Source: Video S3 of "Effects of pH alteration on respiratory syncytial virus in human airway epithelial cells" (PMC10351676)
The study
The authors grow primary human airway epithelial cells from healthy, nonsmoking donors, submerged or at air–liquid interface, infect them with GFP-labelled RSV and treat them with Optate (an inhaled glycine-based alkaline buffer, 120 mM, target pH 9.8) or PBS, then measure infection.

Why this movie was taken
It belongs to a series on ciliary motion before Optate and at set times with it, from 30 min to 8 h; this is the 1 h time point. It is a single panel in transmitted-light-like grey, with no fluorescent marker described; the colour tints are not explained. The paper does not give the microscope, frame rate, scale, donor, Optate dose or infection status for this movie. Culture at air–liquid interface is likely but not stated. No clock, scale bar or label is seen in the two frames checked. About half of the 923 frames are repeats.

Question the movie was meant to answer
What is ciliary motion like in the culture 1 h into Optate exposure?

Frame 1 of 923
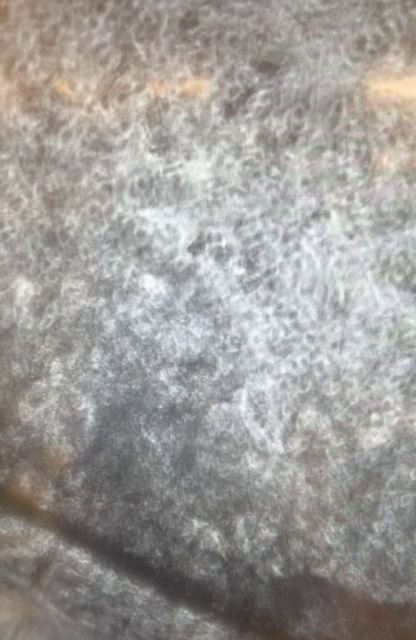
The system is a human airway epithelium grown from primary cells. When it matures, usually at an air–liquid interface, basal cells underlie secretory cells that release mucus and ciliated cells that move it. In ciliated cells, axonemal dyneins use ATP to slide microtubule doublets, bending each cilium several to more than ten times a second; coordination between neighbours turns these strokes into mucus transport. Other work shows that pH tunes this motor: in isolated mouse tracheal cilia, raising pH from 7 to 8 speeds beating from 3 to 15 per second [PMC11312401]. The movie asks whether cilia still beat 1 h into exposure to Optate, an alkaline glycine buffer; how far it has shifted pH inside these cells is unknown.

The epithelium here forms a crowded, largely continuous sheet, with small rounded cell profiles outlined by refractile borders, and no widespread detachment is evident. The contrast comes from unstained cells bending light. Its uneven texture, including a smoother, darker patch beside the cobbled region, may reflect differences in cell height, mucus cover or focus. The dark oblique band is probably not tissue, because a similar band lies in the same place over different cells in the 30 min and 2 h recordings. Individual cilia are not resolved, and a single frame cannot show beating, so ciliary activity must be judged from rapid local flicker in later frames.

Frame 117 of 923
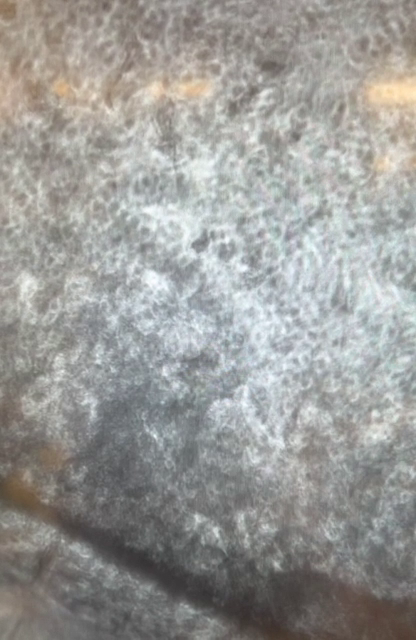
The epithelium stays an intact sheet while a thin, dark strand slides sideways across its surface. Measured against the cells beneath it, the strand's upper part moves about half a cell width toward the streaked cells, while the pale patch and the dark cell pair keep their places. The strand also seems to lengthen, but a faint line crosses the pale cells early on, so rising contrast probably explains much of that.

The strand is probably mucus or shed material carried in the surface liquid. In piglet trachea, mucus strands likewise turn to lie across the ciliary flow that moves them [PMC10661087]. A dark clump several cell widths behind it creeps the same way, which suggests a shared current.

Cilia are a likely source of that current. About five cell widths behind the strand, a patch one or two cells wide oscillates at a steady rate, one cycle every 2.3 distinct frames. The rhythm is local, so shake of the view cannot explain it, and ciliary beating 1 h into Optate is the best reading. Passive liquid flow could still contribute to the drift.

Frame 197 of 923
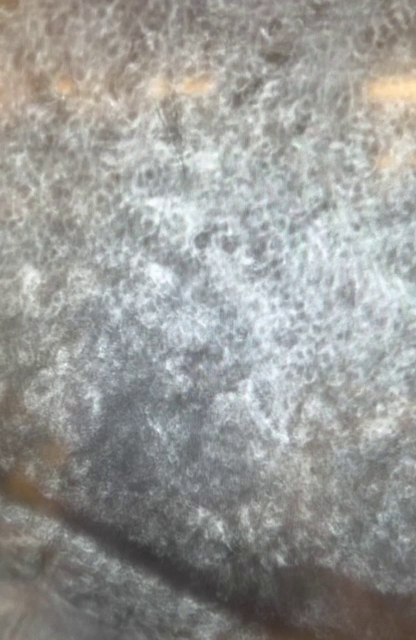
The surface strand keeps moving over a stationary epithelium. It slides about a quarter of a cell width further toward the streaked cells, with its faint lower tail sweeping the same way, while the cells beneath hold their arrangement. The movement is sideways rather than along its length, so its lower end seems parked over the pale patch even though the whole strand is being displaced. This supports my earlier suggestion of ongoing transport.

The strand travels more slowly than the dark clump behind it, which advances by about two thirds of a cell width. A thread touching many cells should meet more drag, and in piglet airways mucus bundles move more slowly than the liquid, probably because secreted mucin holds on to them [PMC5596833]. Partial anchoring here is a guess.

The small patch behind the strand still oscillates at the same rate, as beating cilia would. Near the end, small dark spots beside the pair shift slightly without moving the neighbouring cells, perhaps surface material rather than a change in the cells. No rounding or detachment is evident.

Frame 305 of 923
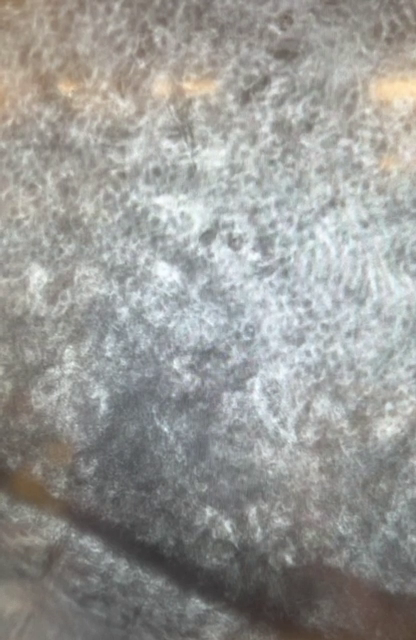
The strand continues to slide over a settled sheet, moving about a third of a cell width toward the streaked cells, while the dark pair and its pale neighbours keep their arrangement. As it moves on, a dark cell that it had covered comes into view behind it. Uncovering a cell in this way is hard to explain by focus alone and shows that the strand lies above the layer, as mucus or shed material would.

Its upper threads separate more clearly late in the interval, probably as the strand pulls clear of this cell. The dark clump behind it moves the same way by more than half a cell width, so both seem to ride one surface current.

The small oscillating patch keeps its rate, though more weakly, so local ciliary beating continues. The parallel streaks to the right also stand out more. They could be aligned mucus or surface relief, but recording interference can make similar bands and no travelling metachronal crest is seen. With no rounding, gaps or shedding of cells, the layer shows no gross injury.

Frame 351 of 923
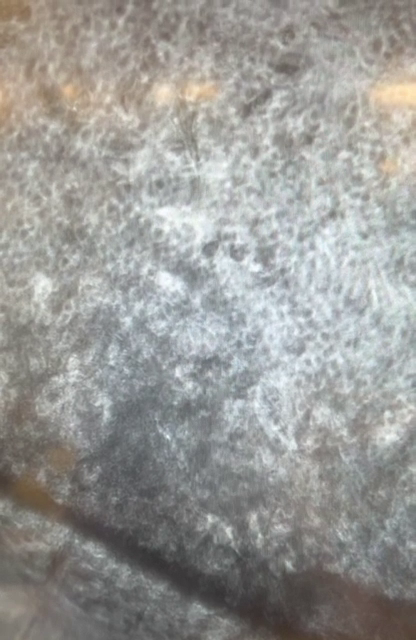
The epithelium stays a coherent sheet, with neighbour arrangements held while the visible field drifts by about two thirds of a cell width, mostly late in the interval. The shift is shared by cells everywhere, so this is movement of the view rather than cell migration.

The strand nearly follows this drift but not exactly: it slips a little further over the cells, by roughly a tenth to a fifth of a cell width, in the same direction as before. That is slow, yet it continues the earlier trend, so the strand is still being carried or pulled rather than being part of the surface.

The dark oblique band follows the drift about as closely as can be judged across its width, so its motion alone does not say where it lies.

The small patch behind the strand still oscillates once every 2.3 distinct frames, so cilia there are probably still beating. The parallel streaks to the right of the dark pair look softer by the end; without a travelling crest, a focus change explains this better than altered ciliary coordination. The cells show no obvious rounding or shedding.

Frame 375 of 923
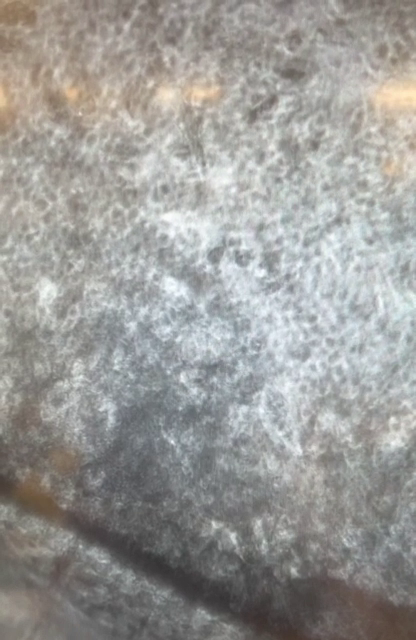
The epithelium did not visibly reorganise over this interval. The dark cell pair and its pale neighbours drift together by less than a cell width and keep their spacing, so this is motion of the view and not cell migration. The strand slips over the cells by only about a tenth of a cell width, too little to judge alone but in the same direction as before.

If the strand is mucus, its condition also bears on the buffer. In other work, MUC5B shape is regulated by calcium and pH [PMC6874590], and alkaline, bicarbonate-rich liquid is thought to help mucins shed calcium and unfold. No swelling, fraying or sudden release of the strand is visible here, but the interval is brief, and its composition and local pH are unknown.

The small patch behind the strand keeps its steady oscillation, so beating goes on there. Elsewhere fine texture flickers without a clear rhythm. That does not mean those cilia have stopped, since many may be out of focus or too fine to alter the image.

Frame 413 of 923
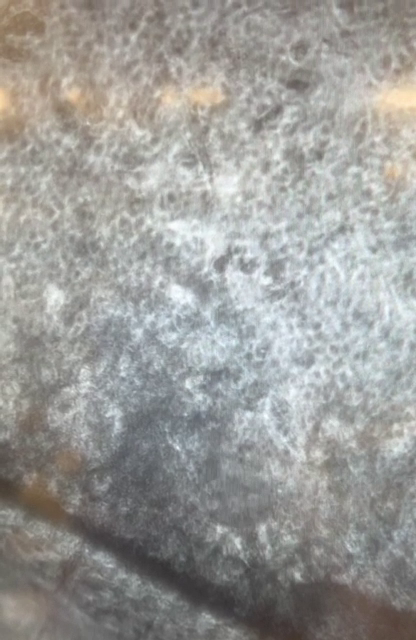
The epithelium keeps its architecture while the visible sheet drifts gently. The dark cell pair keeps its spacing, and no neighbour exchange, rounding or shedding is evident, so this is not cell migration. The strand again slips slightly ahead of the cells, by about a tenth of a cell width, which fits slow carriage over the surface better than a fixed crease.

Cells beyond the strand shift further than those near the oblique band because the whole field shrinks evenly, by about one per cent. Cell contraction or flexing of the culture would not shrink every region alike, so the view has simply moved back a little.

The strand's threads and fine cell borders look softer in the later part, and this softening comes on across the field at once, so it is focus and not evidence of Optate loosening mucus.

The local oscillation behind the strand can still be detected at its earlier rate through this softer stretch, so ciliary beating there probably continues, although its strength cannot be compared fairly.

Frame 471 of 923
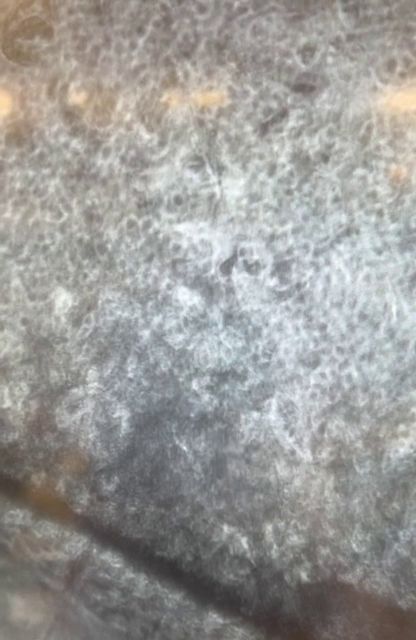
The epithelium holds its architecture, and its cell borders come back into sharper contrast. Cells and strand sharpen together, so this is most simply a return of focus, which supports the view that their earlier softening was optical rather than Optate loosening mucus.

The strand's lower tail is easier to trace, and both it and the upper part slide a little further over the cells toward the streaked area, by a tenth to a fifth of a cell width. The dark clump behind moves about half a cell width the same way. Two objects drifting in one direction, at different speeds, over cells that stay still is what surface transport would produce.

The member of the dark pair nearer the strand changes from a rounded to an oblique, wedge-like outline in the first part of the interval, while its neighbours stay put. It could be a secretory cell or a cell at another height, partly covered by shifting mucus; it neither lifts away nor leaves a gap.

The oscillating patch is weaker here but keeps its rate. No metachronal crest can be followed across the sheet.

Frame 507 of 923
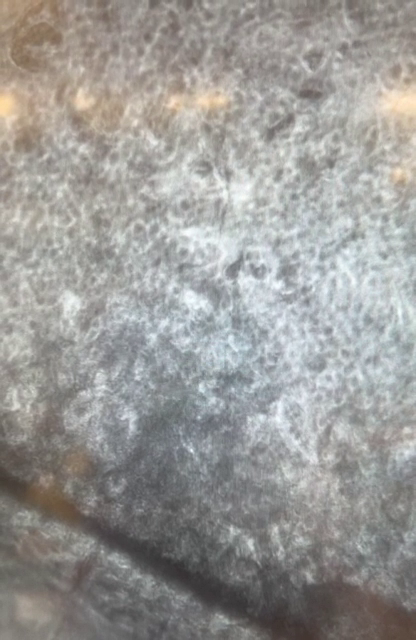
The cell layer stays mechanically quiet while material slides above it. The dark pair and its pale neighbours drift together by about half a cell width, with no cell clearly exchanging neighbours. In other work, mature airway layers are often "jammed": junctions and crowding hold each cell in place. This steadiness fits such a state and argues against gross loss of adhesion under Optate, although altered junctional permeability would not be visible here.

The strand and its tail advance by another tenth or so of a cell width relative to the pair, continuing their slow sideways travel. Clearance is therefore under way here, but slowly, as expected if the strand is partly held or dragged.

Cells nearer the oblique band shift less than those near the strand because the field is still shrinking slightly as the view moves back. The band keeps pace with the sheet across its width.

The small patch behind the strand still oscillates once every 2.3 distinct frames, the rhythm expected of a few ciliated cells beating together.

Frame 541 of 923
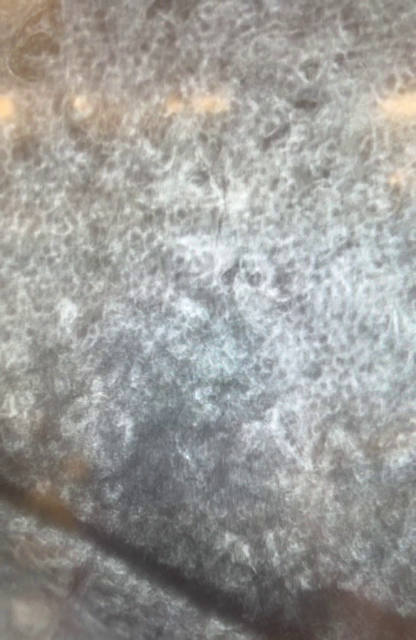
The epithelium again holds its arrangement: the dark pair keeps its pale collar while the visible sheet drifts by less than a cell width. No cell is seen rounding up, lifting or leaving a gap, so the layer still shows no gross loss of adhesion.

The strand and tail nearly follow the cells over this short stretch, slipping by less than a tenth of a cell width in their usual direction. On its own that could pass for attachment; after the longer slide already seen, it reads better as slow, continuing carriage.

The small oscillating patch behind the strand strengthens again at the same rate. The return of a fixed rhythm in the same few cells supports beating cilia whose visibility varies with focus or with material passing near them.

The parallel streaks to the right keep roughly their place among the cells. Fixed relief, aligned mucus or recording interference explains them more simply than metachronal waves, which should travel across the sheet.

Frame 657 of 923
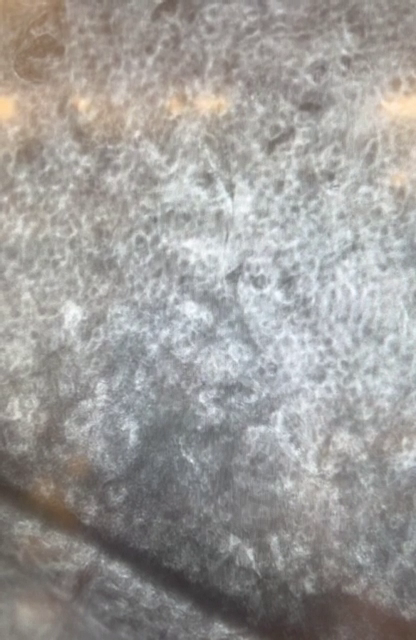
The epithelium keeps its arrangement, but surface material below the dark pair shifts abruptly. Dark material there first slides toward the streaked cells; then, at about frames 625–629, it snaps into a narrow, furrow-like edge running from the pair toward a small ringed cell, and it keeps changing shape afterwards. Control areas on either side do not change at that moment, so a general change of focus or lighting cannot explain it. A mucus thread tightening or letting go is a plausible cause, though a fold could look similar.

The strand keeps sliding, by about a fifth of a cell width, and its tail can be traced almost to the pair. The clump behind moves most of a cell width. Strand, clump and the material below the pair all go the same way, which strengthens the case for transport across the surface.

The oscillating patch is at its clearest early in this interval and fades toward the end. Its steady rate and small size still point to a few ciliated cells beating 1 h into Optate.

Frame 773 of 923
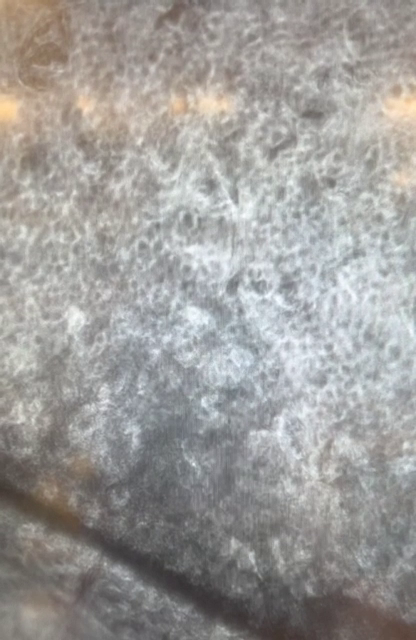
Surface material goes on rearranging over a cell layer that keeps its order. The furrow-like edge below the dark pair shifts irregularly until about frame 740 and then becomes hard to trace. The small scale and speed of these changes, next to still neighbours, suit mucus being tugged about better than focus.

The dark, ringed profile that stands out beside the strand is largely the travelling clump. It has moved step by step toward the strand and now lies over a cell with a dark centre, giving the look of a swollen, ringed cell. Its arrival from outside argues against a cell swelling or discharging mucus there.

The strand and its tail slide about a quarter of a cell width further, still in the clump's direction but more slowly, so the gap between them narrows.

The steady oscillation in the patch behind the strand drops to about the level of the background. Those cilia may have slowed, lost their common rhythm or been hidden by focus or mucus; the movie cannot say which. Continued transport suggests that cilia elsewhere still drive the liquid.

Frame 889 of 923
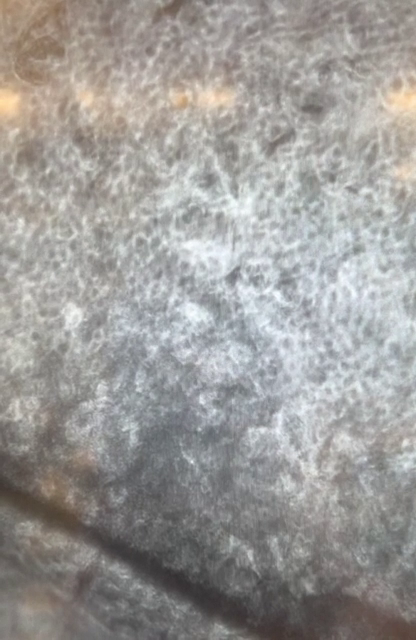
The epithelium stays intact while material passes over it. The dark clump that made a cell beside the strand look ringed moves on by about two thirds of a cell width, changes shape and spreads, and the cell beneath loses its crisp rim. This confirms that the ring came from passing material and not from swelling or discharge.

A second dark, forked body comes into view beside the strand's upper end from about frame 811 and settles nearby, while the strand and tail slide about a fifth of a cell width further. Clearance is therefore still going on, in the same direction and slowly.

Around frames 815–830 the edge below the dark pair shifts suddenly again, and the pair's outline changes with it, while cells to either side stay still. A brief tug on a mucus thread would do this, though that remains a guess.

Differences in drift across the field come from a slight change in its scale rather than flexing of the culture. The steady oscillation seen earlier is not clearly detected here, so beating now has to be inferred from transport.

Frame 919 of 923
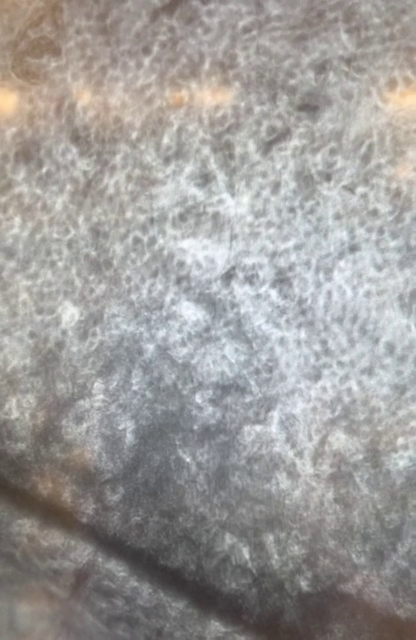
The epithelium ends the movie as it began, a crowded, coherent sheet. The cells around the dark pair drift together by less than a cell width, with no rounding, shedding or neighbour exchange to suggest that adhesion is failing.

The strand's tail is a little easier to follow as it runs toward the wedge-shaped member of the pair. Its slip over the cells in this short interval is less than a tenth of a cell width, so little can be read from it alone. It now lies about two cell widths from where it began, over cells that have stayed in place, which is not what an attached thread or crease would do.

The clump behind it stays spread out as irregular dark patches, and the dark body by the strand's upper end keeps near its place. The surface current, if ciliary, is slow or hindered here.

The movie supports short-term integrity of the layer 1 h into Optate and surface transport over it. Fine flicker persists without a clear rhythm in this interval; a known frame rate and tracer particles would be needed to give beat frequency and flow speed.

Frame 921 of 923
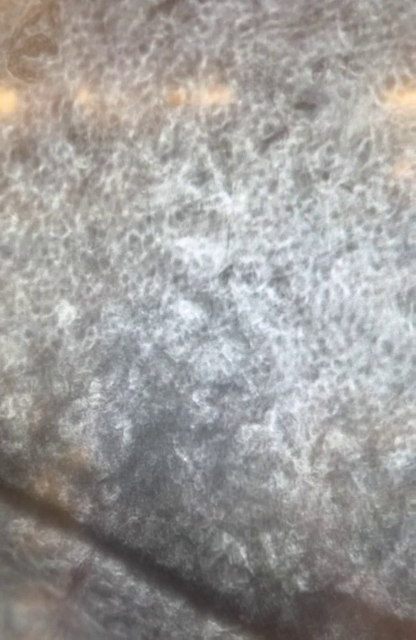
The epithelium did not visibly reorganise across these almost adjacent frames. The strand, the wedge, the dark pair and the pale cells around them shift together by a fraction of a cell width and keep their spacing. The frame rate is not given, but at ordinary video rates this step would be far too fast for cells crawling within a crowded layer, so shake of the view is the cause.

Sharing one such step does not show that the strand is attached. Its slide over the cells has been so slow, about two cell widths in the whole movie, that almost none would be expected between two neighbouring frames.

Fine texture around the cell borders changes no more than the shared shift and slight blur could explain. Two or three frames are too few to show a rhythm: even the oscillating patch seen earlier needed 2.3 distinct frames for each cycle, and many cycles to stand out. The absence of a visible stroke here therefore says nothing against beating.

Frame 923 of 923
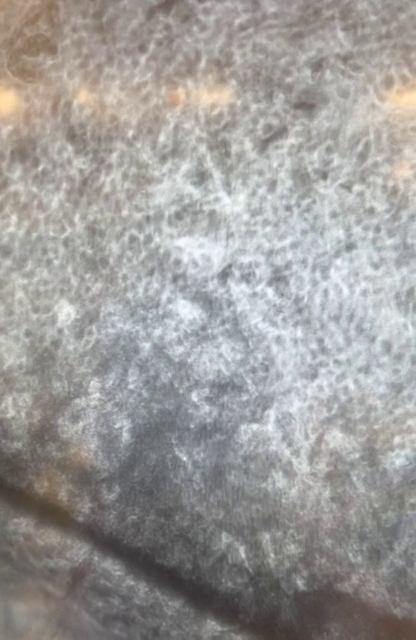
The epithelium did not visibly change over this last step. The wedge, the dark pair, the pale cells around them and the strand's tail hold their spacing and share a shift much smaller than the one just before, so no cell movement is evident and the interval is too short to show surface transport.

Among the cells to the right of the dark pair, fine borders blur slightly and pick up faint parallel smearing. Ciliary tips swept through a stroke could soften borders like this, but the smearing spreads across many cells and into the darker patch, so slight shake, focus or compression is the simpler reading.

The movie thus ends with a layer that shows no gross injury at 1 h into Optate. Its surface strand and clump have been carried one way across still cells, and a few cells oscillated steadily through the first two thirds, so some cilia were probably beating. Whether the buffer has sped, slowed or spared them cannot be told from this movie alone, because the true frame rate is unknown and the same cells were not followed before treatment.

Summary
Mature airway epithelium combines basal, mucus-secreting and ciliated cells; dynein-driven ciliary strokes move mucus, and other work shows that pH can alter beating. Here, 1 h into Optate, a crowded sheet kept its neighbour arrangement from frame 1 to 923, with no visible rounding, gaps or shedding. The movie has no clock or known frame rate, so only frame numbers can be given.

The view drifted by about three cell widths, mostly before frame 507, while the field shrank evenly by about 5 per cent. That is movement of the view, not cell migration. The dark oblique band recurs in the same place over different cells in the 30 min and 2 h recordings, so it is probably not tissue.

Against the still cells, surface material moved. A dark strand slid sideways throughout, by about two cell widths in all, and a dark clump behind it travelled about six cell widths the same way. Below the dark pair, surface material snapped into a furrow-like edge at frames 625–629 and shifted again around 815–830. These events were local, so focus does not explain them.

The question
Some cilia were probably still beating at 1 h. Individual cilia were not resolved, but a patch one or two cells wide, about five cell widths behind the strand, oscillated once every 2.3 distinct frames until about frame 660. If distinct frames came at 30 per second, which is unverified, this would be about 13 beats per second; a faster beat could also appear at this rate. A weaker rhythm, about one cycle per 3.8 distinct frames, lay beside the strand's tail and is tentative. One-way carriage of strand and clump (frames 1–889) supports ciliary transport, although passive liquid flow could add to it. No metachronal wave could be followed.

An unlabelled recording in the series, possibly the one before treatment, shows rhythmic patches over about a fifth of its field, at one cycle per 5–6 distinct frames. Here they cover under one per cent and are quicker. This could mean faster or less synchronous beating, but the field, focus and perhaps frame rate differ, so no effect of Optate can be inferred.

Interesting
First, the strand moves across its own length and more slowly than the clump. In piglet trachea, mucus strands also turn across the flow [PMC10661087], and surface mucin is thought to hold them back [PMC5596833]. Mucin staining (MUC5AC/MUC5B), tracer beads and a known frame rate would test whether this strand is tethered mucus in a ciliary current. I favour mucus over a crease, because a crease should not slide over cells.

Second, the clump passed over a cell with a dark centre at frame 773 and made it look ringed or swollen. This warns that passing mucus can mimic secretion or extrusion in unlabelled movies. A membrane label with optical sections would separate the two.

Third, the oscillating patch faded after about frame 660 while transport continued. Loss of focus, covering mucus or a real drop in beating are all possible, and I cannot choose between them. High-speed imaging of the same cells before and during Optate or PBS, with acetylated tubulin stained afterwards, would decide.

